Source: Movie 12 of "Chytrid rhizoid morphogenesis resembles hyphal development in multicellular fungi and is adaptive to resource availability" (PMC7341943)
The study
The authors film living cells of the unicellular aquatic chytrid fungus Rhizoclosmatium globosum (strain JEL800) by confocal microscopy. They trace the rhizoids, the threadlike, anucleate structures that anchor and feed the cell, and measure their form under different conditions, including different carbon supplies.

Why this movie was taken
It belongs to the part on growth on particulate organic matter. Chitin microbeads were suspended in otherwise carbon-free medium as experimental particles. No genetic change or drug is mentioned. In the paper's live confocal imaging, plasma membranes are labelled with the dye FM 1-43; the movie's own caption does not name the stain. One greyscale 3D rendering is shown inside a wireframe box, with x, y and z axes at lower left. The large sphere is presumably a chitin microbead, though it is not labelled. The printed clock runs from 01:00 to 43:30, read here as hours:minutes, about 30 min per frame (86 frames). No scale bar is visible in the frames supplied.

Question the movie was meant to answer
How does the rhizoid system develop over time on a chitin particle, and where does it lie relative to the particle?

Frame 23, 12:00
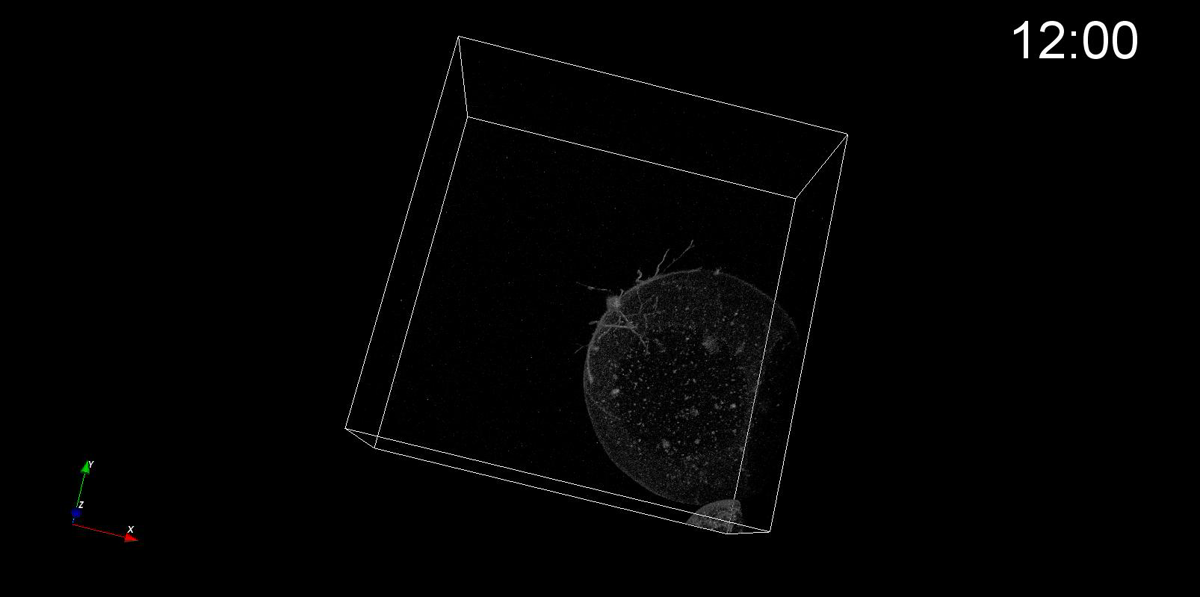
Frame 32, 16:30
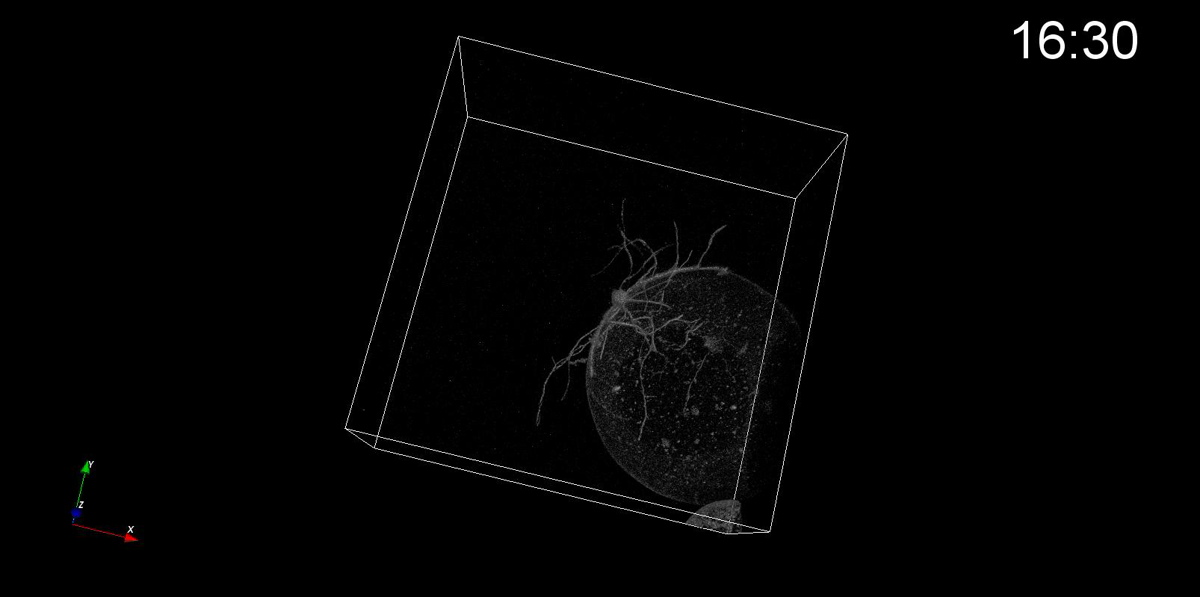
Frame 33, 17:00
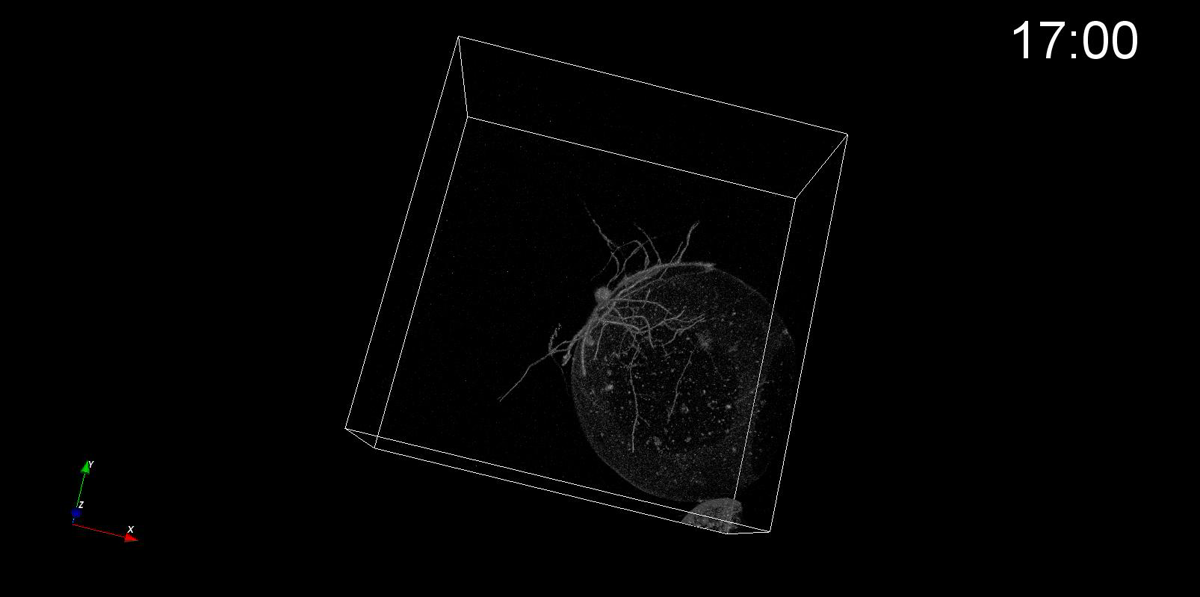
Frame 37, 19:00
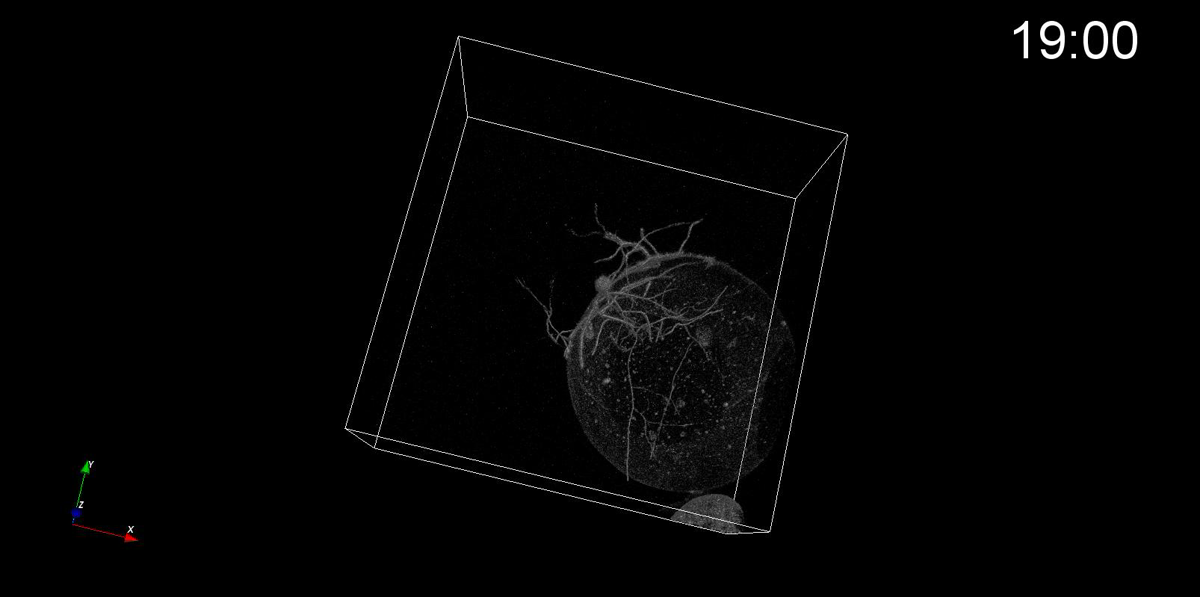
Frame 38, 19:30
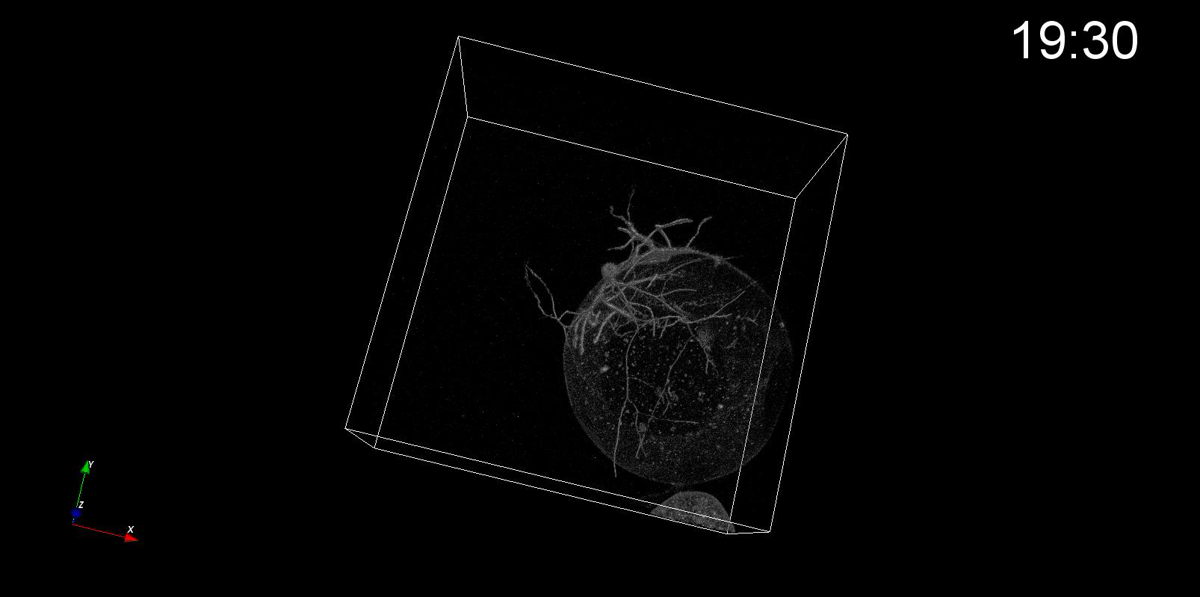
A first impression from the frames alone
A growing rhizoid first appears detached from the network, starting at a pre-existing patch in the bead. Seen: at about 15:00-15:30 a fine thread appears on the bead with no visible link to the founder's branches. Its upper end lies at or just below a textured patch that has been part of the bead since about 01:30. The thread lengthens away from the patch, and only by about 19:00 do founder branches visibly reach the patch and seem to join it. Inference: its parent may have travelled out of view, inside the chitin or on the hidden side, and come out through a pore or weak spot. That would be indirect evidence of penetration in a movie that otherwise cannot show depth. A faint feeder thread on the surface below detection, or a second cell, could look the same.

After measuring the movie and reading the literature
"Detached" rhizoid follows a faint earlier branch
A fungal thread that seemed to start on its own at a spot on a chitin bead was preceded by a faint branch that had grown up to that spot from the cell's side up to two hours earlier, so it probably just crosses the spot in the picture.

What speaks against my reading comes first. At frames 30-32, the frames the reader stressed, the link I propose cannot be measured in 3 of 3 frames, while the thread itself is bright. I found no cause. Part of the path is hidden by the patch. The line that seems to rejoin founder and thread at frames 35-36 is visible by eye but does not pass my contrast test. Raw z-stacks, the decisive test, are not available, and no other bead time series could be opened. Everything here concerns one thread on one bead.

The founder cell sits at the bead's upper left and sends fine branches across it. A thread does lengthen away from a textured patch that was part of the bead from the start. It is visible from frame 28 (14:30), an hour earlier than reported.

It did not first appear without a forerunner. The bead stays still until frame 32, so its fixed texture can be subtracted. A faint filament then runs from the founder side to the patch's left edge at frames 24-27, before the thread shows on the far side. It exceeds every random placement in the dark disc in 6 of 6 frames (24-29) and in the noisier haze in 5 of 6. At frames 19-21 and 23 it is within noise; frame 22 is borderline. The readable stretches light up in order, into the patch outline and later out of it, at about 10 px per frame. One growing tip passing a brighter spot in the line of sight would look like this.

When the bead rolls, patch and thread slip apart by 9-10 px: the offset is -1.0 to 0.1 px at frames 29-32 and 8.6 to 9.6 px at frames 34-36. This points to different depths, one of the reader's own refutation criteria, though the patch also changes shape as it turns.

Seen: the early filament, its order of growth, the slip. Inferred: that filament and thread are the same rhizoid (about 80%). Untested: whether it lies on or in the chitin. A short tunnel remains possible at about 7%.

The paper already states that pioneer rhizoids penetrate the bead, and cites this movie (figure 4). Later papers repeat that rhizoids penetrate chitin. This thread adds no independent evidence for a pore.

Verdict: a real thread; its detached look most likely comes from a faint parent and overlap in projection.

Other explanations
1) Branch enters the chitin and leaves it at or near the patch: about 7%. For: link masked at the patch and lost at frames 30-32, as sinking or poorer staining would give. Against: patch and thread slip 9-10 px; a thread kink moves about -15 px with neighbouring disc blobs (-14), the patch only -5 to -8.
2) Thread is fed by the V-shaped filament meeting it near (697,364) at frames 28-30, or by another undetected founder branch: about 9%. Also no true detachment. For: visible in checks. Against: the thread's upper end already lies above that junction.
3) Second cell at the patch: about 2%. Against: patch present from 01:30 with no thread until 14:30; its growth was not measured.
4) The early link is subtraction residue: about 2%. Against: 6 of 6 and 5 of 6 frames above two nulls.

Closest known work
Nearest: PMC7341943 (opened, source). Same: this movie, surface growth followed by pioneer penetration. Differs: no comment on this thread or patch. PMC7532721 (opened): restates that rhizoids groove and penetrate chitin microbeads; bacterial study. PMC12115818 (opened): rhizoids penetrating Daphnia exoskeleton, still images. PMC10512372 (opened): review, host penetration as an open question. Only passages around search words were read. Left as new: nothing biological; only the correction that this thread had a visible forerunner.

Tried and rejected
My earlier explanation that the link's loss at frames 30-32 was partly due to a thick neighbour in the flank: rejected, since separate flanks also give no consistent link (-7.1 to 4.7). Contrast test of the link after rotation: inconclusive, 18-26 against null 95th percentiles 21-34. Full 3D rotation fit: not done, speckle tracks had many mismatches. Fixed-row peak tracking was captured by speckles, replaced by robust line fits. Movies 10 and 11 cannot test the point.

